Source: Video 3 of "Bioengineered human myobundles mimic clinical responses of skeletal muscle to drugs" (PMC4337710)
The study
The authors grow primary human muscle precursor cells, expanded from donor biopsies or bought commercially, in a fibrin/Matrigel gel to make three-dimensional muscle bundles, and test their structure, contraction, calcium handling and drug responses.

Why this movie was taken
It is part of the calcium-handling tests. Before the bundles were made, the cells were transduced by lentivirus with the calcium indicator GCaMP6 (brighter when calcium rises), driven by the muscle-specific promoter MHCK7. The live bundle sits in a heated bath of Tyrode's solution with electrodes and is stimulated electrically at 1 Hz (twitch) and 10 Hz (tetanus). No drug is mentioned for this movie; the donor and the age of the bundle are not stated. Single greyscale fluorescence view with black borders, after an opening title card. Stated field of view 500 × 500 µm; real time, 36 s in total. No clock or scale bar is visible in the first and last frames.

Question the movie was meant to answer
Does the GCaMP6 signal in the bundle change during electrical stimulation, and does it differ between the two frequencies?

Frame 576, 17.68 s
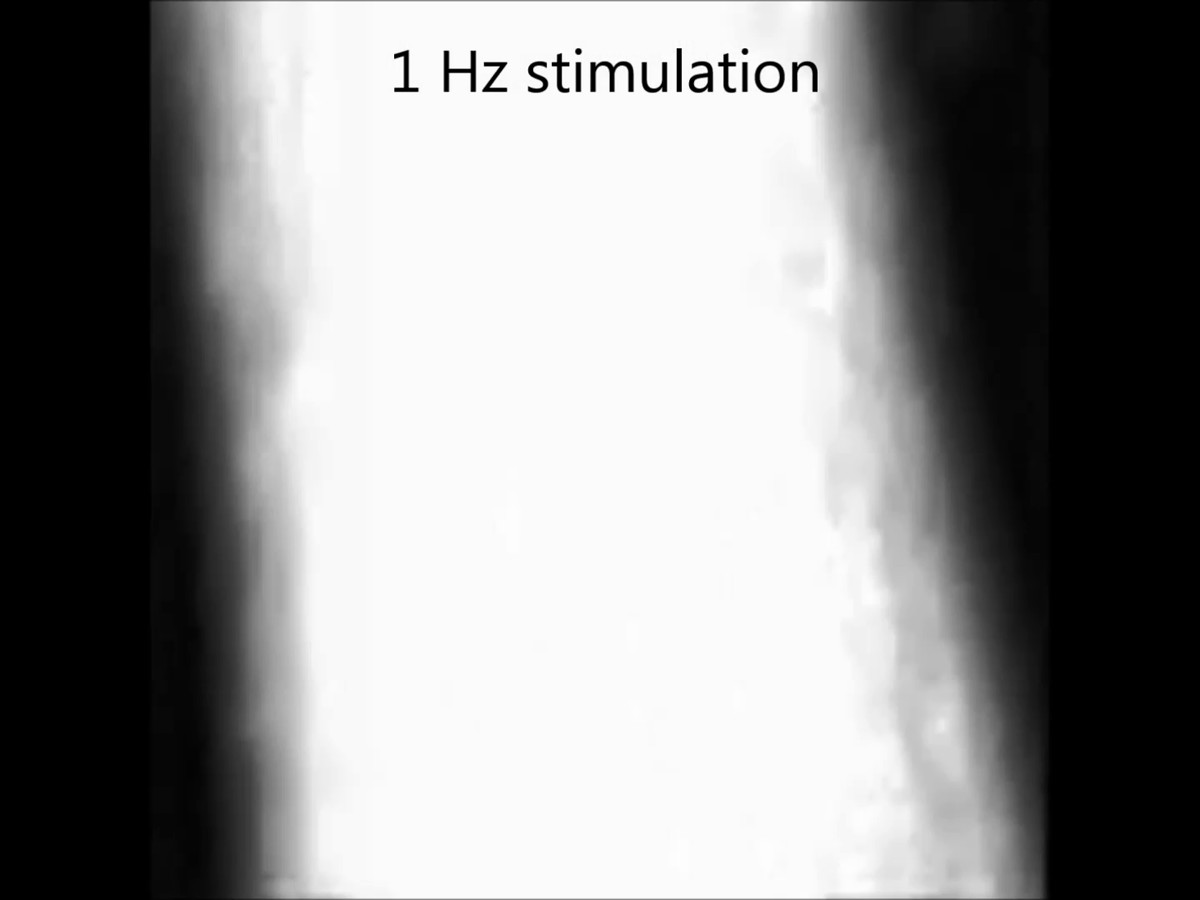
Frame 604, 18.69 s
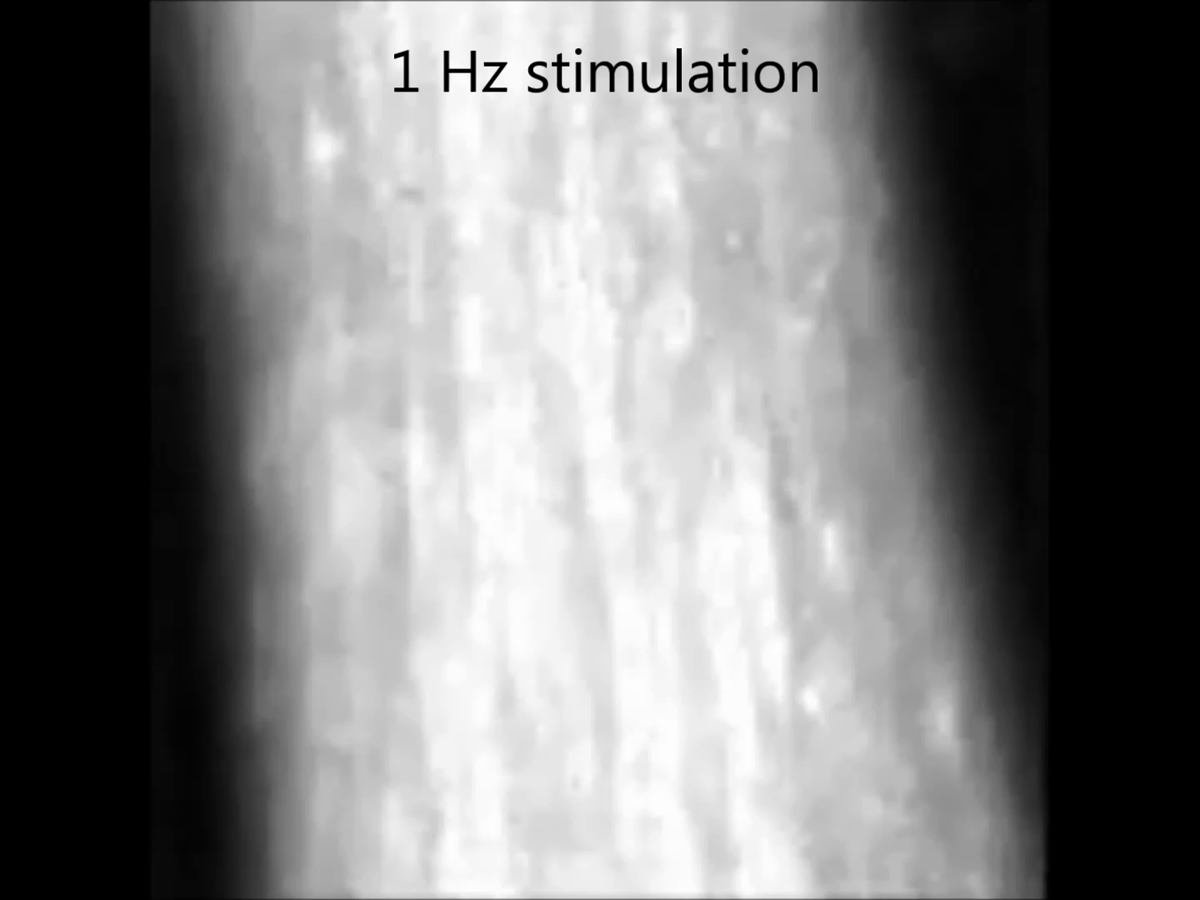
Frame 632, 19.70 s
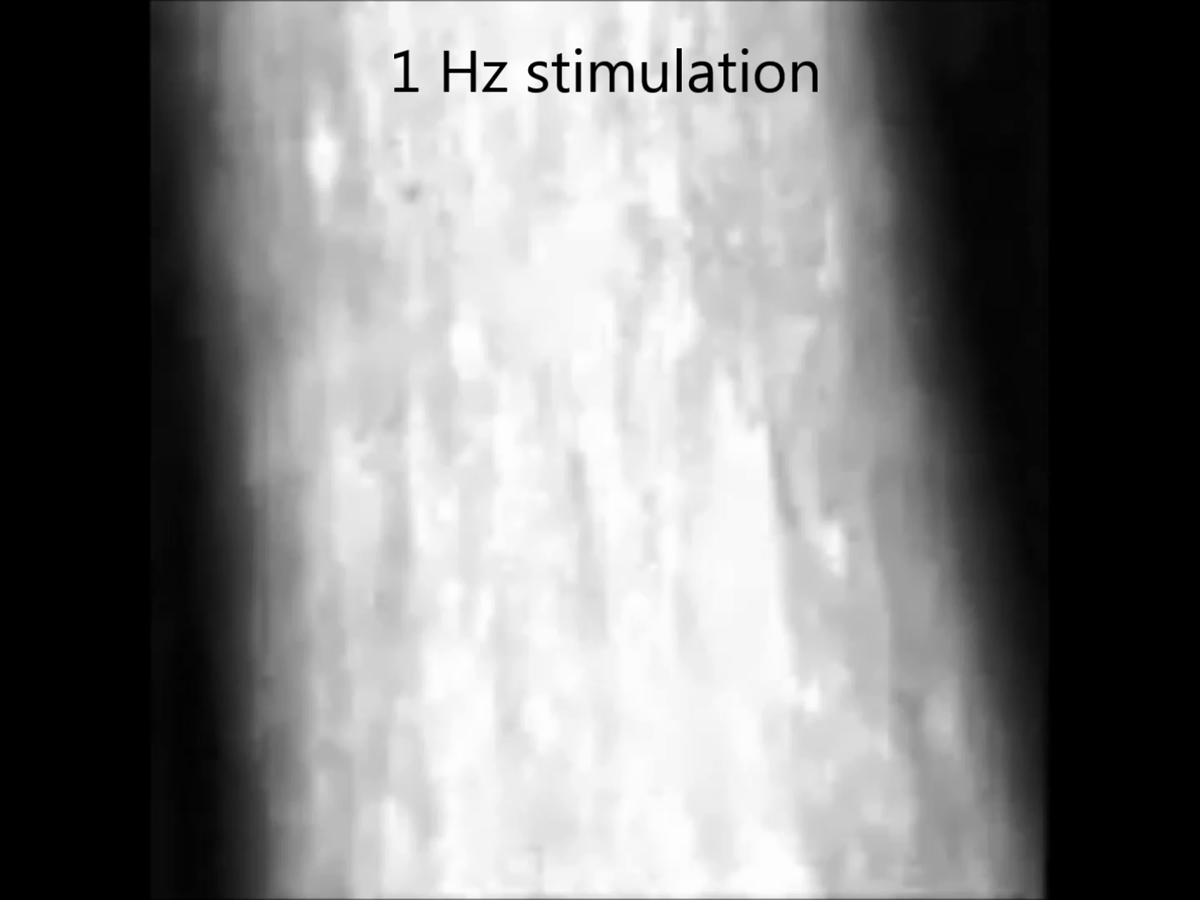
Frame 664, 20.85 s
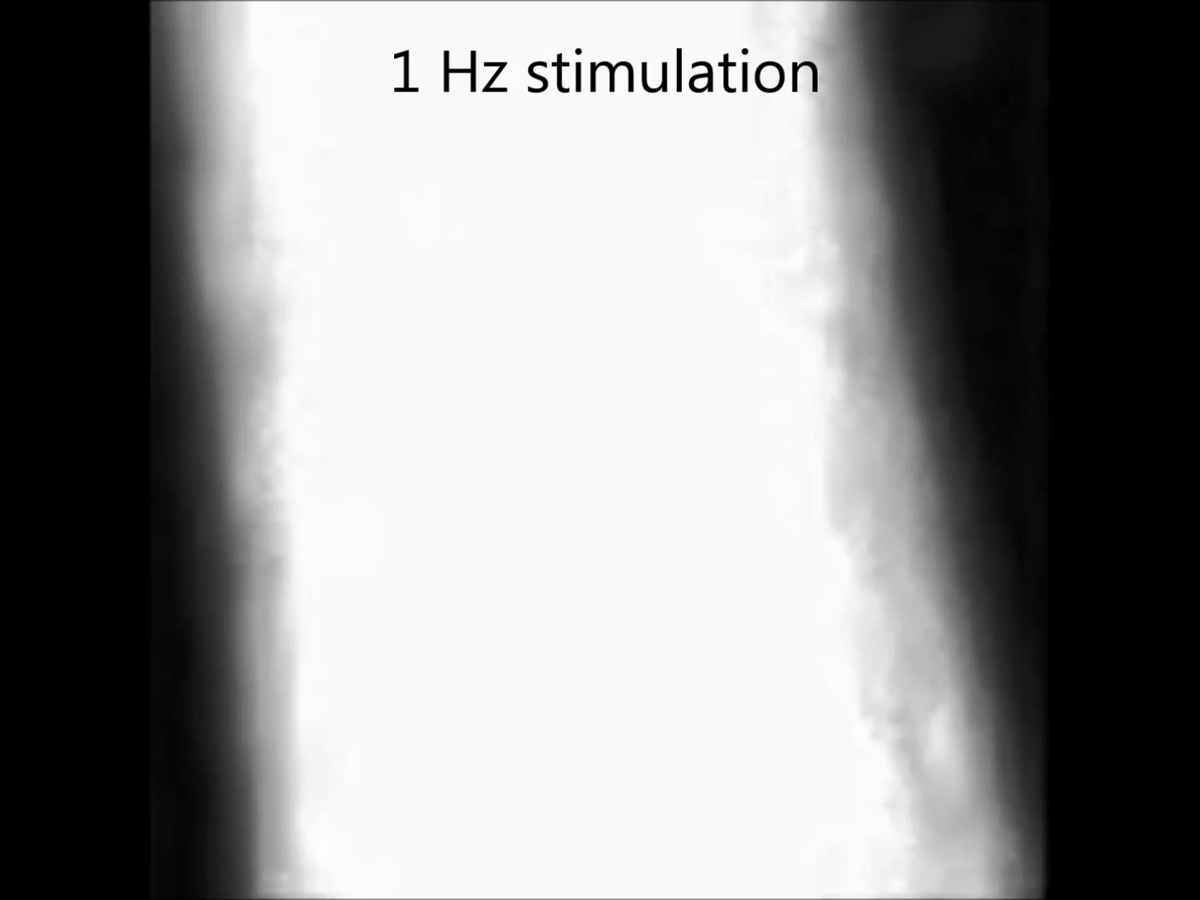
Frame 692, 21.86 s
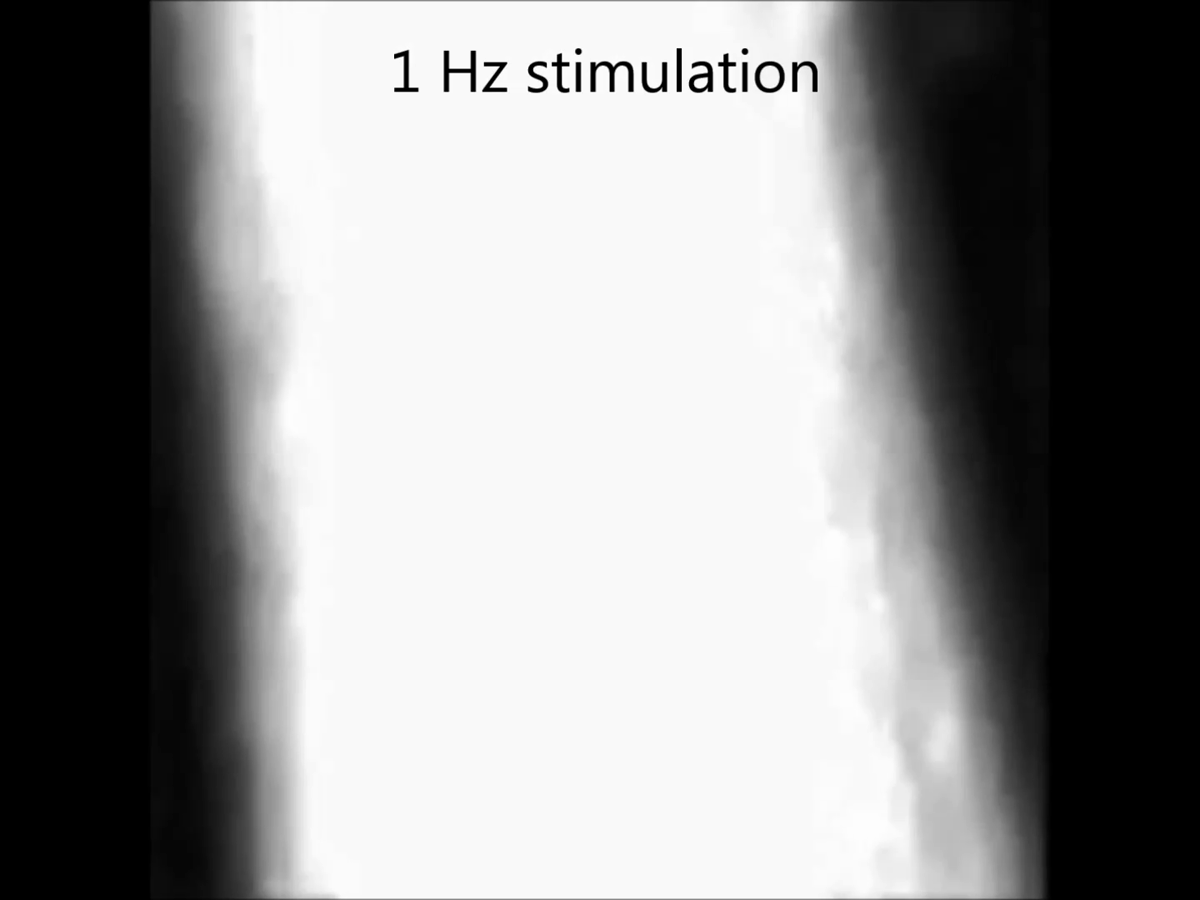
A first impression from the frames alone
Spontaneously active myotubes flare late after each paced release, as if each pulse resets their rhythm. Frames: these strips flare about 0.75–0.95 s after most 1 Hz pulses (about 17.4, 18.4, 21.6 and 22.6 s), while surrounding tissue dims and landmarks are still. In the 10 Hz recording, what looks like one of the same strips flares about every 0.4–0.6 s without pacing. Inference: if it is the same cell, the wait after a pulse is longer than its free-running interval, suggesting a reset plus a pause. Afterhyperpolarisation, sodium-channel inactivation or store refilling could each cause one. An earlier flare could be hidden in the decay of the paced transient, and the two recordings need not share the same rhythm.

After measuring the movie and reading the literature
One muscle fibre re-fires late after each pulse
In one lab-grown human muscle bundle paced about once a second, one fibre segment of the four measured brightens again about 0.8 s after 8 of 9 pulses (weakly after the ninth); whether the pulse resets its rhythm is untested, and the claimed extra pause came from comparing it with a different, faster segment.

Limits first. The tests that would show a reset (pulses at varied phases, another pacing rate, blocked contraction, voltage) cannot be run on this movie, and the one motion test went against significance. What follows concerns one fibre segment of four measured, in one bundle.

Young cultured muscle fibres often fire on their own. In the unpaced clip single fibres keep private rhythms of about 1.05, 0.72 and 0.50 s. What does pacing do to such a fibre?

Each 1 Hz pulse drives the bundle into display saturation, so a fibre is readable only from roughly 0.4 s later. In that window the upper part of the right-hand strip brightens 0.76-0.90 s after the pulse: clearly in 8 of 9 complete cycles, weakly in one. In those eight its raw brightness rises by 8-28 grey levels while surrounding tissue dims. With another background only 7 of 9 largest peaks fall late. The first reader saw a real event.

The comparison behind the inferred pause is wrong. The strip's upper and lower parts vary almost independently. The unpaced rhythm of about 0.5 s belongs to the lower part, which flares late in 4 of 9 cycles and is not locked. The upper part's own unpaced intervals are 0.51-1.01 s; its 0.83 s median wait lies within them. The left strip is not significantly locked.

Is the timing set by the pulse? Firing without reset would cluster this tightly in about 0.02% of simulations from the segment's own few intervals, or 0.7% from its neighbour's; a very regular clock was not tried. Against this, landmarks drift 3-4 pixels over the same interval, regressing out drift leaves p=0.12, and 14 of 18 untracked control columns also look locked. Because drift follows the pulse, regression cannot decide. One unpaced flare is motion-free (30.77 s, +35 grey levels), another coincides with a landmark jump (35.03 s). So the brightening is probably calcium; its trigger, whether reset, stretch on relaxation or after-depolarisation, is untested.

A field-wide excess of flares at 0.69-0.83 s is only a lead: its tiles overlap and motion is incompletely removed.

The paper mentions spontaneous transients, but Figure 3 shows smooth 1 Hz traces and no single-fibre timing. Eight searches found no report of pulse reset in engineered muscle; the nearest opened paper, PMC5760720, shows spontaneous and paced calcium in similar bundles. Resetting an oscillator with a capturing pulse is expected from general knowledge. This is a modest lead.

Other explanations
1. Triggered by stretch or relaxation as the bundle returns to rest. For: landmark x moves from -5 px to about 0 between 0.43 and 0.9 s; flares also follow the fall from both tetani (29.90, 33.87 s). Against: B_up also brightens with still landmarks at 30.77 s. Untested; about 20%.
2. Movement or focus change. For: shifts of about 3-4 px from trough to peak; regression removes significance (R2 0.61, p=0.12); the unpaced flare at 35.03-35.17 s coincides with a landmark jump of up to about 10 px. Against: raw brightness rises while tissue falls; landmark sharpness flat across the flare phases (0.19-0.21); the 30.77 s flare is motion-free. About 15%.
3. Chance 2:1 lock of a cell of about 0.5 s period to a 1.04 s train. Renewal simulation 0.7%, but a very regular clock was not simulated, and the spontaneous clip does contain a regular 0.5 s fibre. The segment with that rhythm here (B_low) is not locked. About 10%.
4. After-depolarisation or rebound release provoked by the pulse. For: B_up flares are 0.04-0.12 after pulses and 0.05-0.10 after tetani against 0.03-0.04 before the first tetanus. Not separable from reset; about 15%.
5. Censoring: flares before about 0.45 s cannot be seen, so delays must look late. Bumps at 0.47 s in 3 of 9 B_up cycles could be a hidden earlier flare or slow decay. This would undermine the reading of the 0.83 s delay as the FIRST interval.

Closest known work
Nearest opened: PMC5760720 (keyword passages): same laboratory's stem-cell bundles with MHCK7-GCaMP6, spontaneous and 1/20 Hz paced transients; same preparation type, no post-pulse timing in passages read.
PMC4337710 (source, opened): spontaneous and paced transients; no per-fibre timing.
PMC5095645 (keyword passages): rat cultured myotubes fire spontaneously; hyperpolarising current lowers the frequency of subthreshold potentials; no pacing reset in passages read.
PMC4672046 (keyword passages): spontaneous and evoked action potentials in human stem-cell myotubes, 0.5 Hz evoked calcium; no reset in passages read.
Not opened (abstract openings only): PMC3930634, pulmonary-vein cells; PMC4332283, ventricular overdrive suppression.
Left as new: a late flare timed to the preceding pulse in one spontaneously active fibre segment of a human bundle; its cause is untested.

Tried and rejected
Fixed-ROI lock test: most control columns also looked locked (14 of 18 at p<0.05), so untracked locking is not specific to the strip; this counts against any claim from locking alone. Treating the right strip as one cell: rejected. Offset regression: removes significance for B_up (p=0.12) and is collinear with phase. Hidden first flare: blocked by saturation. Duplicate frames: near-identical pairs lie at the starts of two clips, not at the flares. Not run: simulation with a very regular clock; landmark-tracked control strips; frames between the kept ones.

